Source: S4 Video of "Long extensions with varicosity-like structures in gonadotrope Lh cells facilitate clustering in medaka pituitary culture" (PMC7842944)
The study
The authors examine the hormone-producing Lh cells (luteinizing hormone gonadotropes) of the medaka fish pituitary, in intact glands and in dissociated primary culture. They describe the cells' shape, their extensions and contacts, and test whether calcium signals pass between cells.

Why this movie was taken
It is one of the calcium uncaging experiments, on cultured cells from adult females of a line with Gfp in Lh cells, one to two days after plating. Cells were loaded with caged calcium (NP-EGTA) and the calcium dye Cal-590, brighter when calcium rises. A brief 405 nm laser pulse (50-250 ms) aimed at one soma frees calcium there. The related figure has two Lh cells joined by a thin bridge, one of them also touching another Lh cell soma to soma; which cell is which, and the target, are not labelled here. Single panel, pseudocolour, probably blue low to red high. Widefield fluorescence, 40x; stated sampling 0.5 Hz. No clock or scale bar is visible in the first and last frames; playback speed is unknown.

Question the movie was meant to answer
When calcium is released in one cell, where in the field does calcium change, and when?

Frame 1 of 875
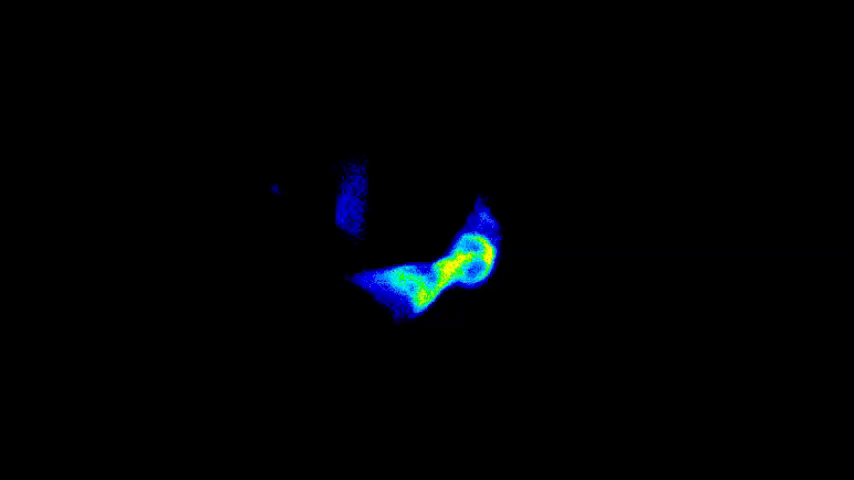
These are Lh gonadotropes, pituitary cells that store luteinizing hormone and release it when cytosolic calcium rises. In the gland, Gnrh normally drives that rise through store release and entry by voltage-gated channels. If the cells are coupled, a rise in one could recruit others and help synchronise secretion. The experiment bypasses the receptor: the 405 nm pulse breaks NP-EGTA in one soma, freeing calcium there. Any later rise in a cell that was not hit would suggest that calcium, a messenger such as IP3, or depolarisation had passed between cells, although a secreted signal or stray light would have to be excluded.

The cells appear to be at a pre-pulse baseline, with no sign yet of a release. A flattened, tapering cell or cell portion adjoins a rounded mass containing two dimmer ovals, possibly nuclei of two closely apposed somata; the borders cannot be resolved in widefield. Another probable cell lies apart and is very dim, and no bridge to it is visible, perhaps because it is too thin to register. Cal-590 is a single-wavelength dye, so the strong signal in the thick cell bodies may reflect dye load and thickness as much as calcium. Only each cell's change from this starting level will be informative.

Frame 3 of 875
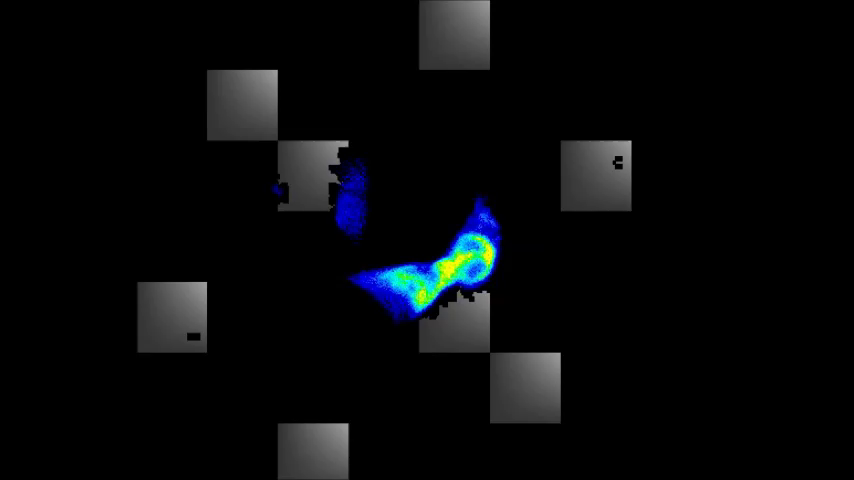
The Lh cells are still at rest. Cal-590 holds the same level and pattern in the tapering cell, in the rounded mass with its two dimmer ovals, and along the narrower stretch between them, so no uncaging is evident yet and no calcium wave is crossing the contact. The very dim separate cell is slightly smoother in texture, but no brighter than the noise allows. The grey square-edged patches are a video decoding fault, not the laser pulse or a calcium signal, since they fall on empty background and stop short of the cells.

The steadiness says little about spontaneous activity. Gonadotropes in other preparations can fire calcium transients without Gnrh, but these two frames lie so close together that they may even come from the same camera exposure. They do extend the baseline against which the targeted soma, and then any neighbour, can be judged.

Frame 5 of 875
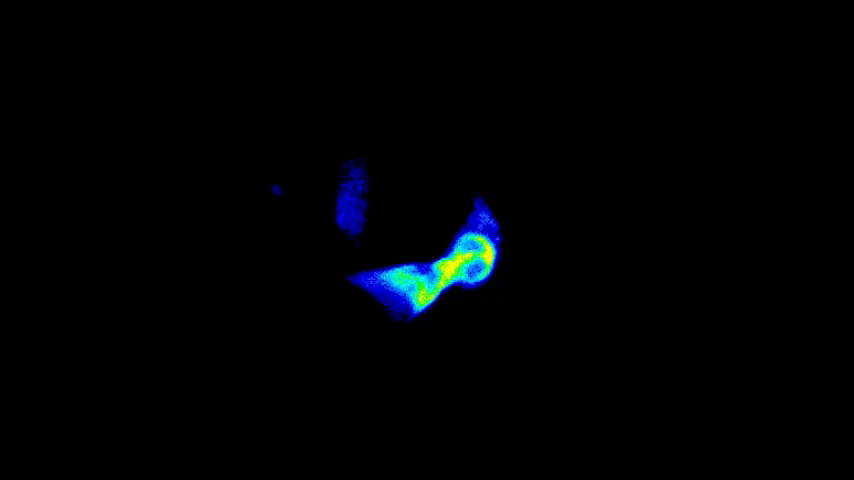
The Lh cells remain at baseline, and no calcium has visibly been released in any of them. Cal-590 keeps the same level and distribution in the tapering cell, the narrower stretch and the rounded mass. The small differences in grain and at the tapering cell's edges are no larger than frame-to-frame noise. A calcium rise from uncaging should instead lift the signal across much of the targeted soma, including its dimmer oval, because freed calcium spreads through cytosol and usually into the nucleus.

With the decoding patches gone, the space around the very dim cell is readable, and no continuous bridge links it to the brighter cells. A faint speck lies off its end nearest the tapering cell, but it is too close to noise to call a process. A thin bridge holds little dye, so this neither supports nor excludes a connection. The dim cell's low signal also means a small calcium rise there could be missed.

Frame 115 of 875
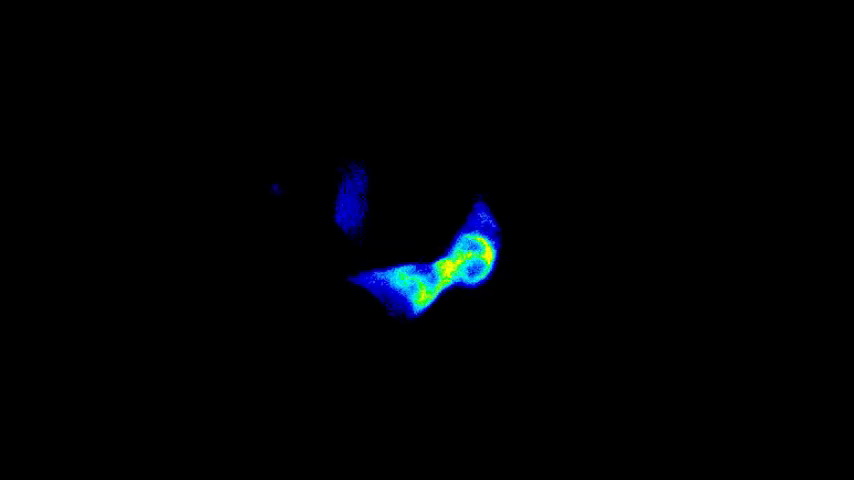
The Lh cells stay at rest over this longer stretch: no cell shows a calcium rise, and none has visibly been uncaged. Cal-590 keeps its pattern in the tapering cell, the narrow stretch and the rounded mass, and the separate cell stays just as dim. The strongest signal in the narrow stretch and around the ovals persists throughout, so it is a standing feature, probably of cell thickness or dye content, and not a wave caught in passing.

The cells are apparently holding cytosolic calcium steady, with pumps and exchangers balancing leak. This is better evidence of quiescence than the first closely spaced frames gave, though brief transients driven by single action potentials could fall between exposures two seconds apart. The rounded mass looks marginally weaker now, which is within flicker or slight bleaching and is no sign of falling calcium. With this stable baseline, a later abrupt rise would be harder to dismiss as spontaneous activity.

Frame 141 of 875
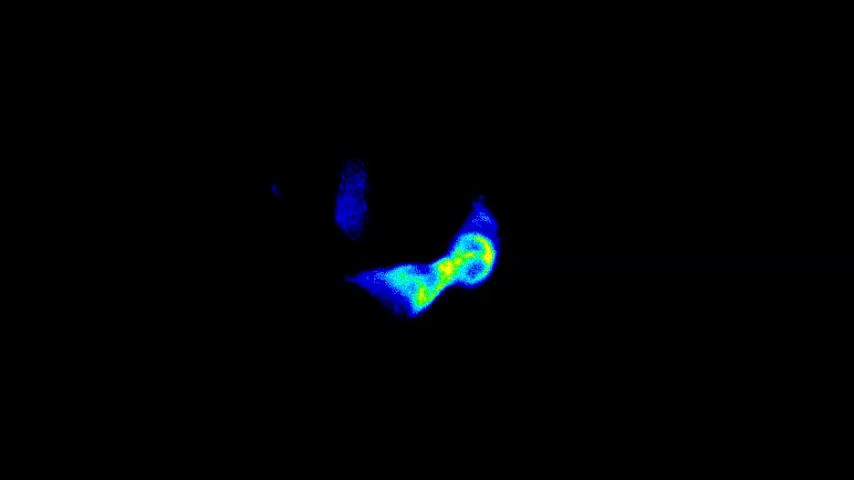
The Lh cells remain at rest, with no calcium release in any soma and no rise passing between cells. Cal-590 keeps its distribution in the tapering cell, the narrow stretch and the rounded mass, where both ovals stay dimmer than their surroundings. The separate cell brightens no more than its neighbours do.

The strongest signal in the narrow stretch and the tapering cell looks slightly weaker, but it wavers up and down along the way. At most this is slight bleaching or dye loss, and it does not show calcium being pumped out. The tapering cell's thin tip and the top of the dim cell flicker near the detection limit, so neither is clearly extending or retracting. Because the drift is flat or slightly downward, bleaching could not mimic a later rise, though it could hide a small, slow one in a weakly loaded neighbour.

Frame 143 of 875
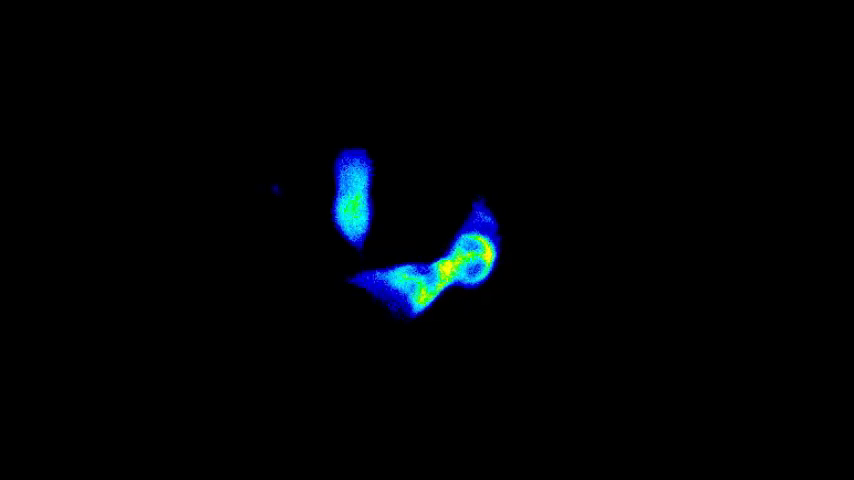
The separate, formerly dim Lh cell has undergone an abrupt calcium rise, and it is probably the uncaging target. Its Cal-590 signal jumps along the whole soma between these closely spaced frames, strongest in the half facing the tapering cell. Photolysed NP-EGTA would drop its calcium this fast, and diffusion, perhaps aided by store release or calcium entry, would fill the cell within one exposure. A spontaneous transient is possible, but the long quiet baseline makes it less likely.

The cell looks larger because its thin margins now exceed the display floor, not because it swelled. A faint thread also appears at its pointed end, directed toward the tapering cell's tip; it is probably part of the bridge, though continuity is unproven. The tapering cell and rounded mass show no comparable rise, arguing against widespread stray uncaging and showing no transfer yet. The earlier suggestion of weak dye loading needs revising: low resting calcium probably contributed to this cell's dimness.

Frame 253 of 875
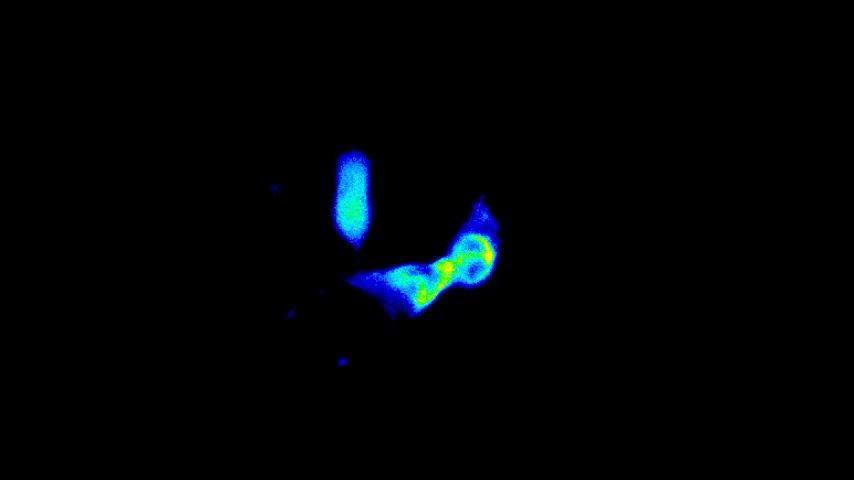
The separate Lh cell is holding its calcium high instead of recovering quickly. Its Cal-590 signal eases slightly over the first dozen or so frames after the jump, then holds and creeps back up, far above the pre-pulse level. Photolysis lasts a fraction of a second, so this plateau probably reflects calcium entry or store release continuing against the pumps, or clearance overwhelmed by a large load. Membrane damage by the laser or a dye near saturation could also prolong it.

Signal also travels out of this cell. The thread at its pointed end fills toward the tapering cell over roughly 10 to 20 frames, spans the gap until about frame 240, then fades. Between about frames 147 and 165 a faint line rises where it lands, passing around the tapering cell's tip and along its margin on the side away from the separate cell, and it persists. The delay and the route argue against stray light. Calcium may be entering a thin edge of the tapering cell, or the separate cell's own extension may run on along its surface. Cytoplasm just inside the margin does not rise, which favours the extension; slight spreading of the edge is a third possibility.

The tapering cell's main body, the narrow stretch and the rounded mass show no rise, so any calcium reaching them has been buffered, extruded or blocked.

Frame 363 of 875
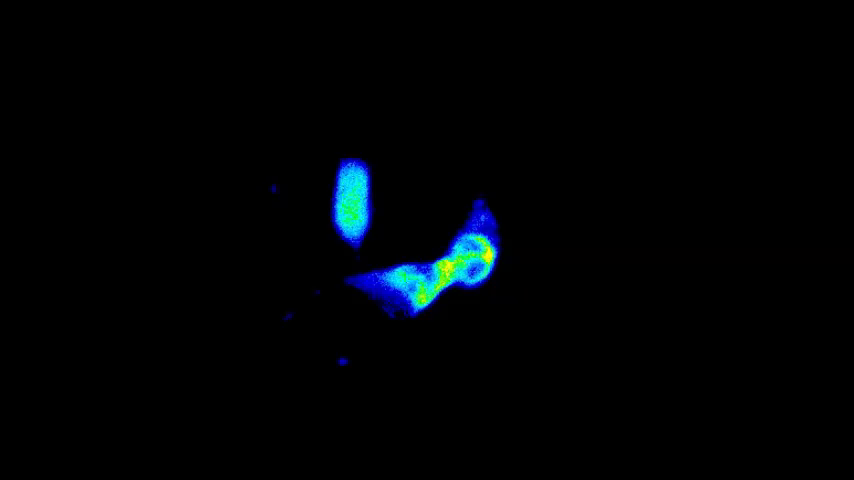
The separate Lh cell still fails to restore resting calcium. Cal-590 strengthens modestly in the middle of the soma and in the half facing the tapering cell, while the other half peaks near frame 300 and then eases back.

The end away from the tapering cell also draws back, mostly before frame 325 and by roughly 6% of the cell's length, while the end facing the tapering cell holds its place. The signal summed over the whole cell hardly changes as its area shrinks, so the local strengthening is better explained by the cell gathering and thickening than by more calcium. High calcium can activate actomyosin through calmodulin and myosin light-chain kinase, so the cell may be contracting. Its faint outer rim is affected by compression, but the brighter part of the soma withdraws too.

The thread fades to the detection limit by about frame 300. The tapering cell's thin process shifts very slightly away from the separate cell and keeps the faint line along its far margin, but its main body and the rounded mass show no rise. Slow or subthreshold transfer remains possible despite the sustained calcium difference.

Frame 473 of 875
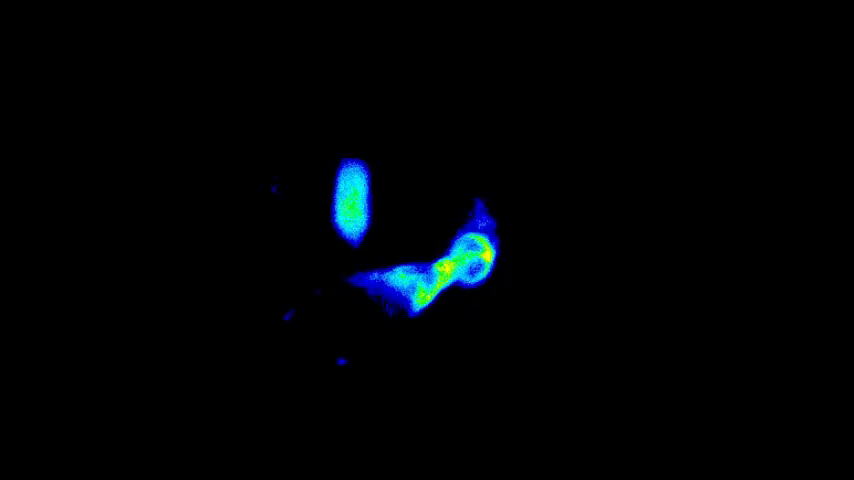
The separate Lh cell keeps its calcium high and has settled into a plateau: Cal-590 neither climbs further nor decays clearly, and the strongest signal stays along the middle of the soma. Entry or store release is probably matching extrusion, although laser damage would look the same. Its far end has stopped drawing back, so any contraction was brief and is not needed to sustain the signal.

In the tapering cell, the moderate signal reaches slightly farther toward the tip, while the main soma keeps dimming slowly and the narrow stretch stays level. The thin process swings back toward the separate cell over the same interval, undoing its earlier slight displacement, so this is more likely a movement than a weak calcium rise at the suspected bridge's end. The thread stays at or below the detection limit, so no calcium is seen crossing now. The rounded mass shows no rise, and nothing is spreading from cell to cell.

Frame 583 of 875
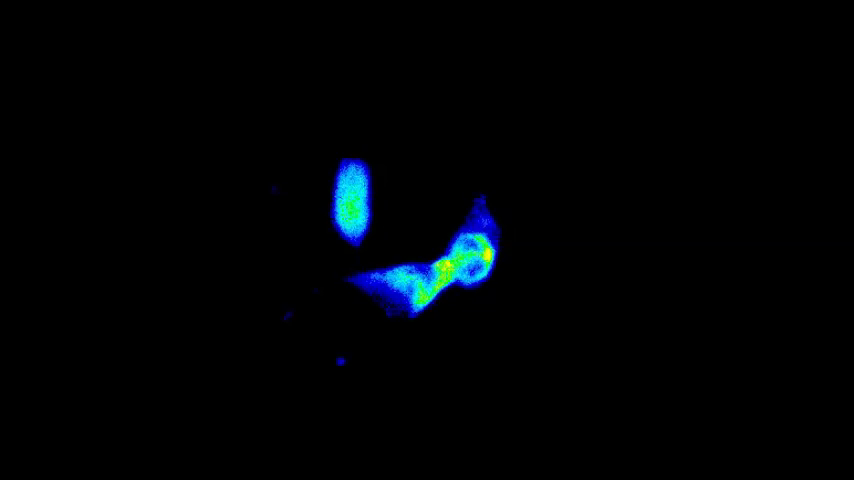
The separate Lh cell still holds its calcium on the plateau. Cal-590 stays high throughout the soma, and its strongest part shifts only a little toward the end facing the tapering cell, by about as much as the grain fluctuates. The cell keeps its outline, so whether entry and extrusion are balanced or the laser has impaired clearance, this steady state does not depend on continuing contraction.

The tapering cell does not build on the possible local rise near its tip: the moderate signal there is no stronger, perhaps slightly weaker, which favours noise or a small shift of the process over calcium arriving through the bridge. Only a faint trace of the thread appears below the separate cell's pointed end, with no continuous signal across the gap.

The rounded mass and narrow stretch dim very slowly. The thin apron beyond the mass, on its far side, fluctuates in extent within the range it has had from the start, so it is not spreading as a lamella, and its interior shows no calcium rise.

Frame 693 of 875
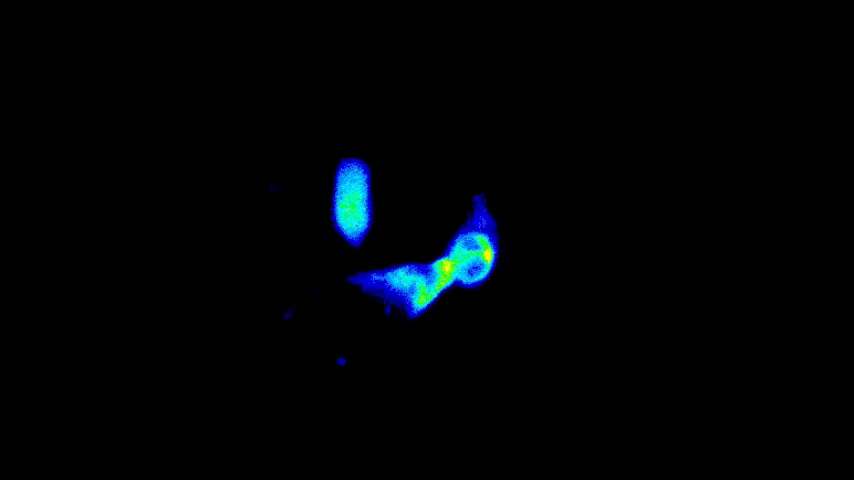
The separate Lh cell still has not restored its resting calcium: Cal-590 stays high along the whole soma. The signal toward the end facing the tapering cell is at most slightly weaker, too little to show that pumps are gaining on the load.

No new response appears in the other cells. The tapering cell, narrow stretch and rounded mass keep their pattern, with both ovals still dimmer than their surroundings, and no continuous thread crosses the gap. The tapering cell's thin tip and lower margin become fainter and more ragged, mainly late in the interval, which is opposite to what continuing arrival of calcium through a bridge should do.

Because these thin regions fade in cells whose main bodies did not respond, slight bleaching or dye loss near the display floor is more likely than retraction, although a small withdrawal of thin edges cannot be excluded. Calcium falling in whatever lit the tapering cell's margin after the pulse would also dim it.

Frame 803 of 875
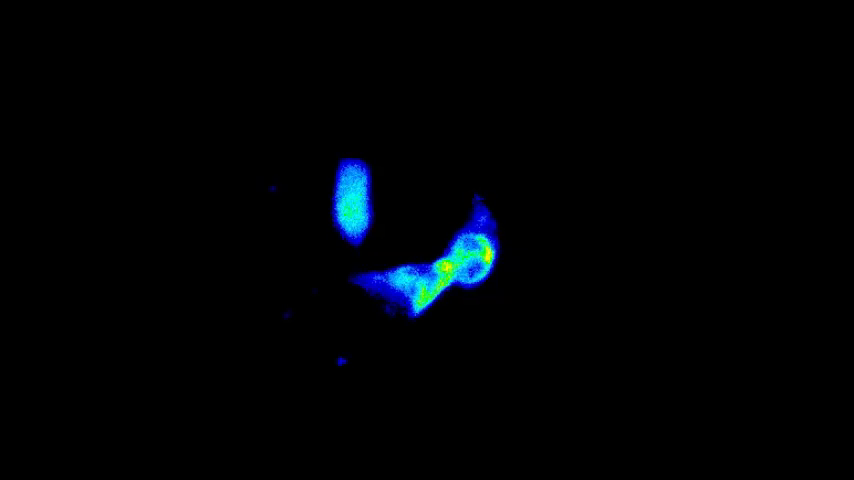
The separate Lh cell still has not cleared its calcium, although its plateau now sags: Cal-590 stays high along the soma, while the strongest region, in the half facing the tapering cell, gradually thins to a few scattered spots. The cell loses about 9% of its signal there, against roughly 2 to 4% in the tapering cell's body, the rounded mass and the narrow stretch, so bleaching alone does not account for the decline and slow extrusion is probably gaining on the load. Unequal dye loss, or leak from a laser-damaged cell, could also contribute. Long persistence is not peculiar to this cell: in another uncaging recording from the same study, the cell that jumps also stays raised for hundreds of frames, but it declines from the start and ends near its resting level.

The tapering cell's body and the rounded mass still show no calcium rise. Both ovals stay dimmer than their surroundings, the tapering cell's tip fades without clearly withdrawing, and the thread gives only a brief, broken trace. Coupling strong enough to raise calcium in a whole neighbouring soma is therefore not detected, even with a prolonged rise on one side. Because the drift is downward, a small, slow transfer could still be masked.

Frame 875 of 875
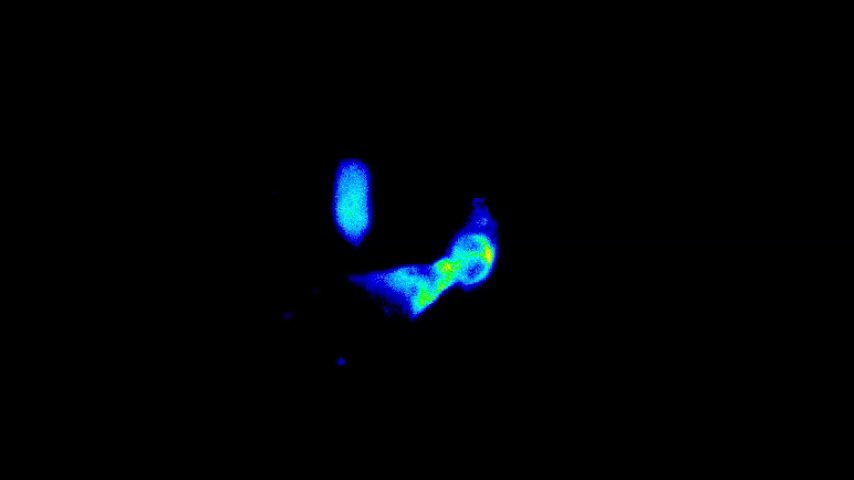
The separate Lh cell ends the movie without restoring its resting calcium. Its Cal-590 signal stays well above the pre-pulse level, while the strongest patch, facing the tapering cell, fades a little more. The rounded mass and the tapering cell's body hardly change over this interval, so slow extrusion probably contributes, although the narrow stretch also weakens and some bleaching or dye loss is likely. A long plateau after a brief stimulus still points to continued entry, overwhelmed clearance or laser damage.

The other cells end without a detectable rise in their main bodies. The tapering cell's tip is slightly fainter, and any trace of thread in the gap is too faint and brief to show calcium crossing.

Only the separate cell has responded with an abrupt rise throughout its soma. The order of events, soma first, then the thread, then a faint line along the tapering cell's tip and margin, makes it the likely source and target. Because the target is unlabelled, a relay from one of the brighter cells is not strictly excluded, but no signal was seen moving that way.

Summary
Lh gonadotropes release stored luteinizing hormone when cytosolic calcium rises, and coupling between them could spread that trigger. Uncaging NP-EGTA bypasses the Gnrh receptor to test for spread. Only frame numbers are available, because playback speed is unknown.

From frame 1 to 141 the cells stay at baseline: the tapering cell and the rounded mass beside it are bright in Cal-590, and a separate cell is dim. Between frames 141 and 143 the separate cell's calcium jumps along its soma. A thread from its pointed end then fills toward the tapering cell, spans the gap until about frame 240 and fades. Between about 147 and 165 a faint line rises around the tapering cell's tip and along its far margin. The separate cell dips slightly, then holds a plateau; its local strengthening by 363 accompanies a shortening with little change in total signal. It changes little to about 650, then sags by 875 while staying far above baseline. Continued entry, overwhelmed clearance or laser damage could explain this poor recovery.

The main bodies of the tapering cell and rounded mass show no rise. Their slow dimming from the start probably reflects bleaching or dye loss.

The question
Largely answered for where and when. Calcium rises strongly in one place, the separate cell, between frames 141 and 143, and stays high to frame 875. Signal then moves outward along its thread, and a weak line appears on the tapering cell's tip and far margin about 5 to 20 frames after the jump. No rise is detected in the tapering cell's main body, the narrow stretch or the rounded mass.

The movie does not settle whether calcium passes between cells. The order, soma then thread then margin, makes the separate cell the likely target and source; a relay from a brighter cell is not strictly excluded because the target is unmarked. The line may be calcium entering a thin part of the tapering cell, the separate cell's own extension running along it, or slight edge spreading. Cytoplasm just inside the margin does not rise, which favours the extension. A small, slow transfer could also be lost under the dimming.

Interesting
1. The line beyond the thread. In another uncaging recording from the same study (S3 Video), a long extension lights up in beads, progressively farther from the cell that jumps, over about 50 frames, without a detectable rise in the dim cell it leads to. Here, too, signal may fill an extension without filling the neighbour. That the line appears is fairly sure; whose cytoplasm it lies in is not. Test with a different membrane label in each cell, a gap-junction blocker, and uncaging after cutting the thread.

2. The separate cell hardly recovers after a brief stimulus. In S3 Video the raised cell also stays high for hundreds of frames, but it declines from the start to near rest. Here sustained entry, weak extrusion, laser injury or a 405 nm effect on the dye are all possible. The late sag exceeds the dimming of the other cell bodies, so some clearance is likely. Test with 405 nm light on dye-loaded cells without cage, calcium-free medium, and a membrane-integrity dye.

3. The separate cell's far end draws back by roughly 6% of its length, mostly between about frames 225 and 325, while the end facing the tapering cell stays put. Calcium-activated actomyosin may be contracting it against an anchored contact. The withdrawal is moderately sure; the cause is a guess. Test with a membrane marker, myosin inhibition and an ionomycin-induced rise.

4. Three small isolated specks near the tapering cell are absent before the pulse and emerge at about frames 161, 173 and 245, then persist to the end while fading. They could be thin processes gaining calcium, or settling debris and display-threshold effects; the nearest to the tip appears last, which does not suggest an orderly wave. Confidence is low. Test with membrane labelling, raw images and a cage-free pulse.

